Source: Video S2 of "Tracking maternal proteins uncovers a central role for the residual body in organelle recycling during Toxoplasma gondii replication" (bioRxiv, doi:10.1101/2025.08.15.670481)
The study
The authors put HaloTag on proteins of different organelles in T. gondii tachyzoites, which multiply inside host cells by building two daughters within each mother. Dye given before invasion and then washed out marks only protein already present in the starting parasite ("maternal"), so its fate can be followed.

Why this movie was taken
It follows a secretory-organelle protein live while daughters form. Parasites grow in human fibroblasts, with no drug or knockdown mentioned. Magenta: maternal RON2-Halo (rhoptry protein), labelled with Janelia Fluor 646. Green: IMC1-YFP, marking the inner membrane complex under the plasma membrane of mothers and daughters. The video list says RON2, but one figure legend cites Video S2 for MIC2-Halo (microneme protein), so the magenta marker is not fully certain. Single panel, single optical plane, widefield, 100x objective. Methods state one image every 15–30 min for 12 h; the exact interval is not given for this file. 52 frames; no clock or scale bar is visible in the frames supplied.

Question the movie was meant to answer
Where is the magenta-labelled protein over time as the parasites replicate, and how does its position relate to the green outlines?

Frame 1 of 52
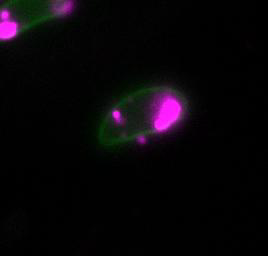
The system is a single *Toxoplasma* tachyzoite in a human fibroblast, where it normally sits in a parasitophorous vacuole. IMC1-YFP marks the meshwork lining its inner membrane complex and traces one closed outline. Tachyzoites divide by endodyogeny: two daughter scaffolds assemble inside the mother, enclose a nucleus and organelles, and finally take over her surface. Rhoptries and micronemes, the organelles secreted for invasion, cluster at the apical end, and each daughter needs its own set. Because the dye was washed out, only protein made before invasion is labelled, so the movie can test whether the mother's stock is discarded, degraded or passed to the daughters.

The parasite now looks undivided, with no daughter outlines inside the IMC1 contour, though very early buds could lie outside this plane. Most maternal protein sits in a dense mass at one end, probably the apical organelle cluster; saturation hides whether it consists of rhoptry necks or micronemes. A small spot near the opposite end may be a separate vesicle or protein in a degradative compartment. Another lies just outside the outline, possibly material released during invasion or shed into the vacuole. A partly visible neighbour also holds concentrated maternal protein near its periphery.

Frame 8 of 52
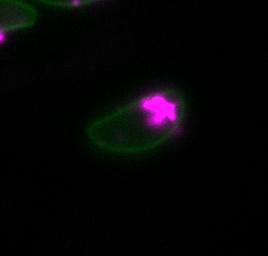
The parasite is still between divisions and keeps rearranging its maternal secretory protein without dividing it up. IMC1-YFP traces a single outline with none of the internal cups that growing daughters would form, so this is probably G1 growth or the phase before budding. The maternal stock stays at one end as a mobile cluster: it separates into two or three bodies, gathers into a compact mass, and is now lobed. Short-range movement on actin by myosin F, which positions secretory organelles in other *Toxoplasma* work, could explain this, though rotation through one focal plane would also rearrange the bodies.

The small body near the opposite end comes and goes, so its present absence does not show degradation or return to the cluster. The external spot lingered beside the parasite, then faded from that place, perhaps by leaving focus. My apical assignment is provisional, because the cluster occupies the broader end and tachyzoites usually taper apically.

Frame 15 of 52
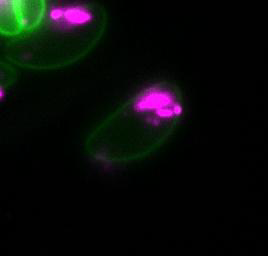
The central parasite remains in its pre-budding phase, retaining its maternal secretory stock at one end: IMC1-YFP still traces a single outline with no internal daughter cups. That outline looks slightly fuller, consistent with growth before division, though a change in tilt could do the same. The cluster briefly separates into a large mass and smaller bodies, regathers, then spreads into several bodies, one of them small and round at the parasite's edge. This reversible regrouping favours mobile organelles held loosely together over breakdown. Faint spots deeper in the cell and near the opposite end appear and vanish too irregularly to show steady export or degradation.

A neighbouring undivided parasite also holds its stock as several bodies. Beside it, two closely apposed profiles carry much stronger IMC1-YFP. In other work, growing daughters are IMC1-rich, so these are probably daughters in a parasite further through its cycle, but they are cut off by the field edge and their mother is not resolved. Maternal protein lies close to them, without yet showing whether they inherit it.

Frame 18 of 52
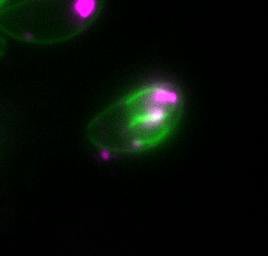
The parasite has entered endodyogeny and is building two daughters inside itself. Faint IMC1 haze beneath the maternal cluster is followed one frame later by paired, bright, curved walls, which then lengthen and come to occupy most of that half of the mother. The sudden appearance probably combines rapid IMC1 recruitment to the buds with their entry into focus. The mother's weaker outline persists, so her own scaffold is still in place. In other work, daughter scaffolds grow from apex to base around dividing organelles; here their open ends face away from the cluster, strengthening my assignment of that end as apical.

The maternal stock first stays mainly apical to the buds, with one lobe reaching toward them. It then separates into an apical mass and a second body overlapping the wall between the daughters. This could be the start of redistribution into them, but widefield overlap cannot show entry. A faint spot lies near the lower daughter's basal edge, and the external spot is again visible, so neither establishes inheritance or loss.

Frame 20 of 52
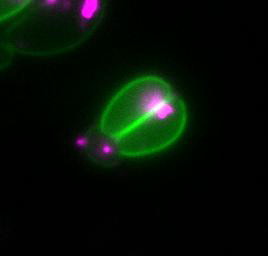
The daughters have replaced most of the mother's surface and are emerging from her. Their IMC1-YFP walls first extend nearly to their basal ends while her faint outline persists. One frame later they form most of the visible boundary, with only a weakly labelled remnant at the base, probably the forming residual body. In other work, the maternal scaffold is dismantled as daughters adopt her plasma membrane and recycle some of her IMC material.

The maternal secretory protein passes through a dispersed phase: several bodies lie along or within both daughter profiles, and another sits near their apices. Most then regathers apically on both sides of the shared wall. This supports inheritance by both daughters more strongly than the earlier overlap did, though one widefield plane cannot prove enclosure. Actin–myosin F transport could drive the redistribution. One body lies within the basal remnant, so some protein appears to have been left there or routed through it; its later fate will distinguish disposal from recycling. The spot at the remnant's outer edge may be the earlier external one.

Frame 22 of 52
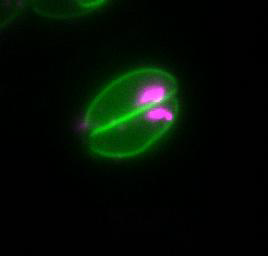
Division of the maternal stock is now clear: each daughter holds its own mass of maternal protein in her apical half. The bridge of signal over the shared wall resolves into two masses separated by IMC1-YFP, and they stay apart one frame later, so partition is much better supported than before. Similar-looking masses do not prove equal shares, since both are saturated.

The basal remnant shrinks quickly as the daughters lengthen, probably because they draw in leftover maternal cytoplasm and membrane. Its bright maternal body first sits at the cleft between their basal ends, then is gone, while the outer spot only dims. In other work, actin-dependent recycling returns micronemes from the residual body to daughters; that could apply here, but degradation or loss of focus fits equally well. A faint spot in one daughter cannot be identified as the returning body.

The neighbour now shows a bright IMC1 curve inside its fainter outline, so it is probably budding too, out of step with this pair.

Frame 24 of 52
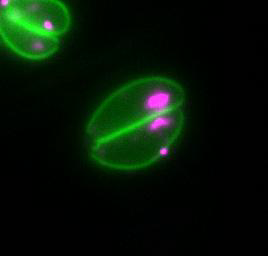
The two daughters are settling in as separate parasites, each keeping its inherited maternal protein in its apical half. The shared IMC1-YFP wall stays between the two masses through both steps, which strengthens the case for lasting partition. Within each daughter the stock still reshapes, as it did in the mother, consistent with mobile organelles. The IMC1 outlines remain incomplete at the base, where, in other work, sister parasites stay joined through the residual body; one focal plane cannot show a bridge here.

A round body now sits on one daughter's lateral edge, while her main mass looks smaller. It may have split from that mass, whose pointed side faced this edge one frame earlier, or be the external spot, lost from the base and displaced within the vacuole. Export is therefore unproven.

A nearby pair, which may be the budding neighbour's progeny or the earlier IMC1-rich pair, carries maternal signal in both profiles, bright in one and faint in the other. That could mean unequal inheritance or different focus.

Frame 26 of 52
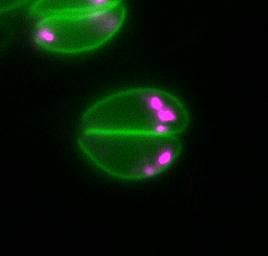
The two daughters remain undivided and keep separate maternal stocks, probably in early G1: the IMC1-YFP wall still lies between them and neither contains new buds. Each stock keeps regrouping apically. One daughter's compact mass moves against the shared wall, then opens into two touching bodies and a smaller one beside the wall. Her sister's mass first lies next to the round edge body; the two then separate, leaving a bright apical body and a dimmer one farther back, just inside her outline. If this is the same edge body, it is more likely part of her mobile inherited stock than exported material, though its identity across such long intervals is uncertain. No comparable bright body reappears at their joined bases.

In the nearby pair, the fainter profile's maternal signal became bright and then blurred, so focus now explains my earlier "unequal inheritance" better. That profile also carries a bright body at its opposite end, perhaps basal protein awaiting recycling or disposal, newly visible as the pair shifted into the field.

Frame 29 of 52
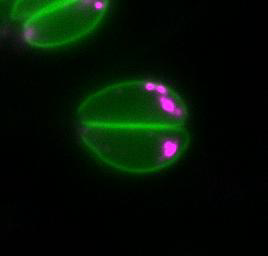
The two daughters still show no internal IMC1-YFP buds, so they are probably in G1, with each inherited stock staying mobile in its apical half. One daughter's bodies gather into a compact mass, shift against the shared wall leaving a small body behind, then spread as a chain along her outer side. Movement along actin or the cortical cytoskeleton could do this, though rolling through the focal plane could contribute.

Her sister's main mass blurs and dims, then returns bright beside the wall, so the dimming was probably defocus, not degradation. Her edge body is no longer separate and may have rejoined that mass. The two stocks lie opposite each other across the wall before moving apart; their signals' overlap there does not show exchange.

Faint spots appear briefly in her basal half and at the joined bases. They could be material trafficking through a residual-body connection or degradative vesicles, but show no direction. The nearby pair's basal body fades, with clearance, movement and defocus all possible.

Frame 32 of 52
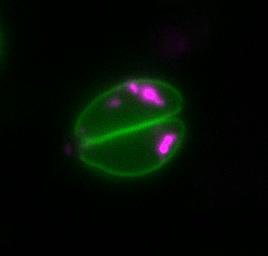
The two daughters remain undivided and keep remodelling their separate inherited stocks, with no internal IMC1-YFP buds yet, consistent with G1. One daughter's chain condenses into a single mass, then reopens with a smaller body along her outer side and a dim one near mid-cell. Her sister's mass gives off a round body toward the shared wall, appears compact again, then resolves into two touching bodies. This reversible grouping again suggests several mobile organelles held loosely together, though defocus may merge them. The mid-cell body could be moving basally or just entering focus.

A faint spot just outside the joined bases persists and follows them as the pair turns, so it is probably tied to the residual body or vacuole. That would be a small pool neither daughter has inherited, with no sign yet of recycling.

The nearby pair, before leaving the field, carries maternal signal in both sisters on either side of their wall, further supporting inheritance by both.

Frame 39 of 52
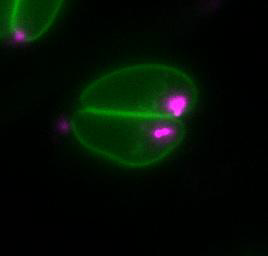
The daughters keep their separate inherited stocks apical and may now be nearing their own division. A faint IMC1-YFP haze has appeared inside both, just basal to the maternal masses. Similar haze preceded the first buds, but there are no defined cups yet, so early budding is only a possibility.

In one daughter, a body like the earlier mid-cell one becomes sharp farther back along her outer side, then disappears as the stock regathers apically. Her stock opens into three bodies, then compacts. This fits a basal excursion and rapid return, though loss of focus remains possible. Her sister's stock splits into three bodies, blurs, then condenses into a short chain. Signal on their wall is transient and gives no evidence of exchange.

The spot outside the joined bases persists and becomes clearer as the pair turns, favouring a tethered residual-body or vacuolar pool that is not visibly recycled. Other labelled particles, however, appear in the host cell or around it, well away from any IMC1 outline in focus and in a new place each time. Some maternal protein therefore lies outside focused parasites altogether, perhaps secreted or left behind by others, and this spot could have begun the same way. A neighbouring pair re-entering the field also carries a body at one end, whose polarity is unresolved.

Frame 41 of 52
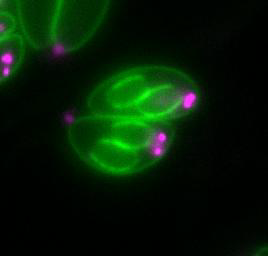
The two sisters have entered a second round of endodyogeny together, each building two daughters inside herself. IMC1-YFP first forms short, paired cups where the faint haze lay, so that haze was probably early budding. One frame later the scaffolds have lengthened into four larger profiles while both mothers' fainter outlines persist. Such synchrony fits a shared cell-cycle state; in other work, cytoplasmic bridges through the residual body help keep sisters in step.

The two litters appear to face opposite ways. In one mother the open ends of the daughters face her base, as in the first division, and her maternal protein, now two bodies, lies beyond the closed bud apices. In the other the open ends face her own apical tip, the end that has pointed away from the joined bases since she formed. Her maternal protein is pressed into that tip, so it is apical in the mother but lies on the open, basal side of her daughters. Daughters usually share their mother's polarity, so this pair is probably reversed, though an oblique view through one focal plane could mislead. Faint signal over one of these buds could be early entry or out-of-focus light.

The spot outside the joined bases remains outside every new scaffold, and a neighbouring pair carries a similar spot where its sisters meet, strengthening the idea of a basal, residual-body-associated pool that neither sister has inherited.

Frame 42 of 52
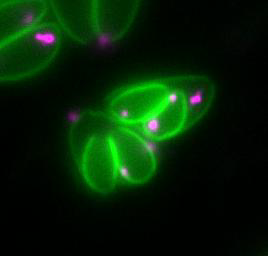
The four new daughters have lengthened, and the maternal protein has left its purely apical position, entering a dispersed phase like the one before partition in the first division. In the right-hand mother, the part not yet taken over by her daughters is her own apical tip, as expected if they are growing in reverse. A bright mass stays in that tip, within her faint IMC1-YFP outline. Three other bodies now lie along the daughters: one at their shared wall near the tip, and one toward the far end of each profile, which would be the daughters' apical ends. Some of the stock therefore seems to have moved the length of the buds while the mother's scaffold still stands, perhaps along actin, although overlap cannot prove enclosure.

Her sister's daughters keep the usual polarity and form most of the apical boundary, leaving a weakly labelled basal remnant. Her two bright apical bodies have given way to two dimmer ones along the edges of a single daughter; the other has none in focus. Defocus or dispersal is as likely as loss or unequal inheritance.

The basal spot stays outside the remnant, with no visible recycling. Neighbouring pairs show no buds, so synchrony holds within this vacuole but not between vacuoles.

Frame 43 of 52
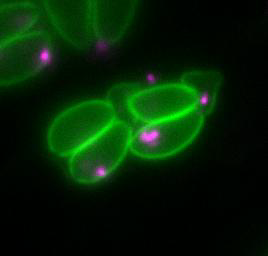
All four second-generation daughters are now emerging: near-complete IMC1-YFP walls form most of each pair's boundary, leaving one weakly labelled maternal remnant per pair. In the left-hand pair the remnant lies at the mother's base, as in the first division. In the right-hand pair it lies at what had been the mother's apical tip, so her daughters have probably formed facing the opposite way to her and turned her old apex into their basal end. A whole-cell flip between frames could give the same picture, but the bud openings already pointed this way.

Most of her other maternal bodies have given way to one large lobed mass in one daughter, toward the end away from the remnant and so probably her apex, repeating the earlier dispersal and regathering. One body stays in the remnant, leaving recycling or disposal open; here it may simply be stock left where the mother had kept it. In the other pair, one daughter holds a compact body toward the end away from the remnant. Neither remaining daughter shows a clear mass, so this division could be unequal, though their stocks may lie out of focus.

The external spot has probably moved with the turning left-hand remnant and is still outside every daughter.

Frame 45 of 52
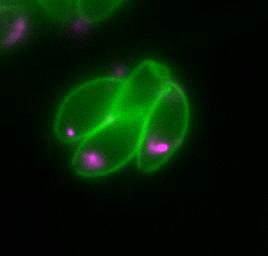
The second division is finishing: both maternal remnants disappear within one frame as the daughters lengthen into their place, probably by absorbing leftover cytoplasm and membrane. The four parasites then pivot into a rosette, typical of sisters tethered basally in other work, though no bridge is visible here.

Maternal protein now lies toward the apical end of at least three daughters. One left-hand daughter that seemed empty reveals a small body, which weakens my suggestion of all-or-none inheritance. Unequal shares remain possible, and the blurred fourth daughter may hold hers out of focus. In the right-hand daughter, a smaller body separates from the main mass, then an elongated cluster replaces both.

The right-hand remnant's body first sits at the daughters' basal cleft, then vanishes, repeating the first division. Recycling is plausible, but its return is not seen. The external spot stays outside and blurs. A neighbouring parasite briefly shows IMC1-YFP curves inside its outline, probably buds, so that vacuole lags only slightly behind this one.

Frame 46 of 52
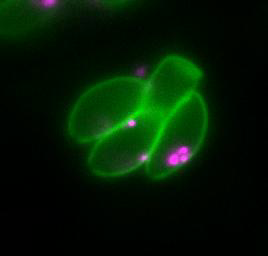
The four second-generation parasites have left division and remain in their rosette, moving their inherited maternal protein about as their mothers did between divisions. No IMC1-YFP buds are visible inside them. The right-hand daughter's elongated cluster resolves into three touching apical bodies, again suggesting several discrete organelles held loosely together.

Her middle neighbour loses her compact apical mass, leaving faint haze, a small body on her lateral edge and a brighter one at the wall shared with the upper-left daughter. The edge body may have split from that mass, but a faint trace already marked the wall, so the brighter body may simply have come into focus. Its overlap with the wall hides which sister holds it. The upper-left daughter's small body also gives way to haze, where defocus is likelier than degradation in one interval.

The fourth daughter, probably tilted, still shows no distinct maternal body, leaving unequal inheritance open. The external spot persists outside all four, with no sign of recycling.

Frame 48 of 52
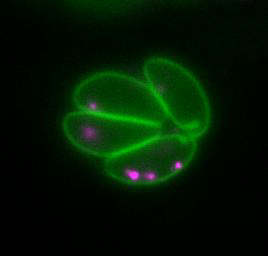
The four parasites remain between divisions, rolling into a flatter rosette and still moving their inherited maternal protein. Their IMC1-YFP outlines converge on a small unlabelled space, probably where the residual body tethers their basal ends. The short bright IMC1 segments there could be overlapping basal walls; none resembles an apical bud.

The right-hand daughter's clustered bodies first pack into two, then spread along her outer side, with one now near her base. This suggests another basal excursion, although rolling may have brought that body into focus. Her middle neighbour regains a compact apical mass that later blurs, so its earlier loss was dispersal or defocus, not degradation. The upper-left daughter again shows a small apical body.

The fourth daughter, now lying flatter, carries only faint haze beside a wall. This strengthens the case for an unequal share without excluding out-of-focus protein. The external spot persists, then disappears as the group turns; a faint trace in the central space cannot be identified as it, so recycling remains unproven.

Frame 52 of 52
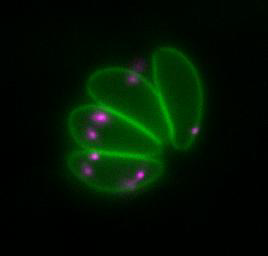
The four second-generation parasites are still between divisions, with no IMC1-YFP buds, as the rosette opens into a fan with its basal ends converging. All four now probably hold maternal protein. The fourth daughter, which had looked empty, shows one body at her basal edge, then clearly inside her apical half, then again near her base. If it is a single body, it travels much of her length between frames, probably along actin. This weakens my case that she inherited none, but shares still look unequal: the most heavily labelled sister compacts and disperses her stock, ending with four bodies, two apical and two farther back. Her middle neighbour fades to haze, then regains two, so that loss was again defocus or dispersal.

Such mobility does not argue against rhoptries: in other work they rearrange continually, divide and fuse, and vesicles carrying rhoptry protein run toward both poles on actin and myosin F (PMC7880465). A few separate bodies per parasite fit the listed rhoptry marker better than a microneme protein, which in this study's MIC2 movie fills the whole anterior end, though form alone cannot identify the marker. A blurred spot remains outside, perhaps the uninherited pool. Overall, maternal protein persists through two divisions, mostly apical and redistributed during budding, but less is now visible: roughly half the signal seen at the start. Its recycling through the residual body was never directly seen.

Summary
*Toxoplasma* tachyzoites divide by endodyogeny, in which two daughter scaffolds grow inside the mother and take over her surface. No clock is shown; if frames are 15 min apart, one cycle here took roughly 6 h, which matches the 6 h between budding rounds in the same study's clocked MIC2 movie.

The parasite first stayed undivided, with its maternal secretory protein mostly at one end, which later budding identified as apical. It built IMC1-rich daughters at about frames 16–18 (~4 h). The protein dispersed and regathered as they emerged (19–20), then lay as separate apical masses (21–22), while the maternal remnant shrank. Between divisions each stock split and regrouped repeatedly, probably as actin-driven organelles, though parasites also rolled through focus.

Both sisters budded together at frames 40–41 (~10 h), one apparently with daughters facing the opposite way to herself, and four daughters emerged by 43. By 52 they were fanned out with basal ends converging and carried fewer, smaller bodies, some far from the apex. Sharing among more cells cannot by itself explain the fading, because the signal summed over the whole vacuole fell to about half (a minimum, since early frames saturate). It fell gradually and barely changed across the first division, so bleaching, slow turnover or defocus is likelier than bulk discard at division.

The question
The movie answers this partly. Position is clear: maternal protein lies mostly inside the IMC1 outline, near the apical end (frames 1, 32). It first stays at the mother's apical end (18, 41), apical to the buds except in the apparently reversed litter. It disperses along the daughters while the mother's outline still stands (19, 42), then lies inside emerging daughters, separated by their shared IMC1 wall (22, 43). Some of it therefore persists and is inherited through two divisions. A little occupies the maternal remnant (20, 43) or lies outside every outline (1, 43).

One widefield plane and saturated signal leave exact shares, the moment of entry into daughters and the fate of the remnant protein unresolved. The few discrete bodies fit the listed rhoptry protein RON2 better than MIC2, which fills the anterior end in its own movie. Their mobility is no objection, because rhoptries are known to rearrange, divide and fuse (PMC7880465). Form alone does not prove the marker.

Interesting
1. In both divisions a maternal body sits in the remnant, reaches the daughters' basal cleft and vanishes as the remnant shrinks (20–22, 43–45). This could be recycling into daughters, degradation or defocus. A separate spot outside the parasite recurs near the joined bases, and a neighbouring pair carries one too (43), but labelled particles also lie away from any outline (33–37), so its origin is open. I am confident of the pattern, not its meaning. Fast volumetric imaging with photoconverted remnant protein, with and without actin or myosin F disruption, would test it.

2. One second-round mother seems to build reversed daughters: their open ends face her own apex (41), and her remnant, still holding maternal protein, forms there (42–43). Maternal bodies nevertheless reached the daughters' presumed apical ends, so delivery may follow the daughters' polarity, not the mother's. Confidence is moderate, since oblique views could mislead. An apical-complex marker in z-stacks would test it.

3. Second-generation sisters look unequally supplied: one holds four bodies, another a single body that appears at different positions along her length (50–52). Old organelles may be shared by chance, with new synthesis making up the difference. Confidence is low; two-colour pulse-chase labelling and summed, unsaturated z-stacks over many vacuoles would test it.

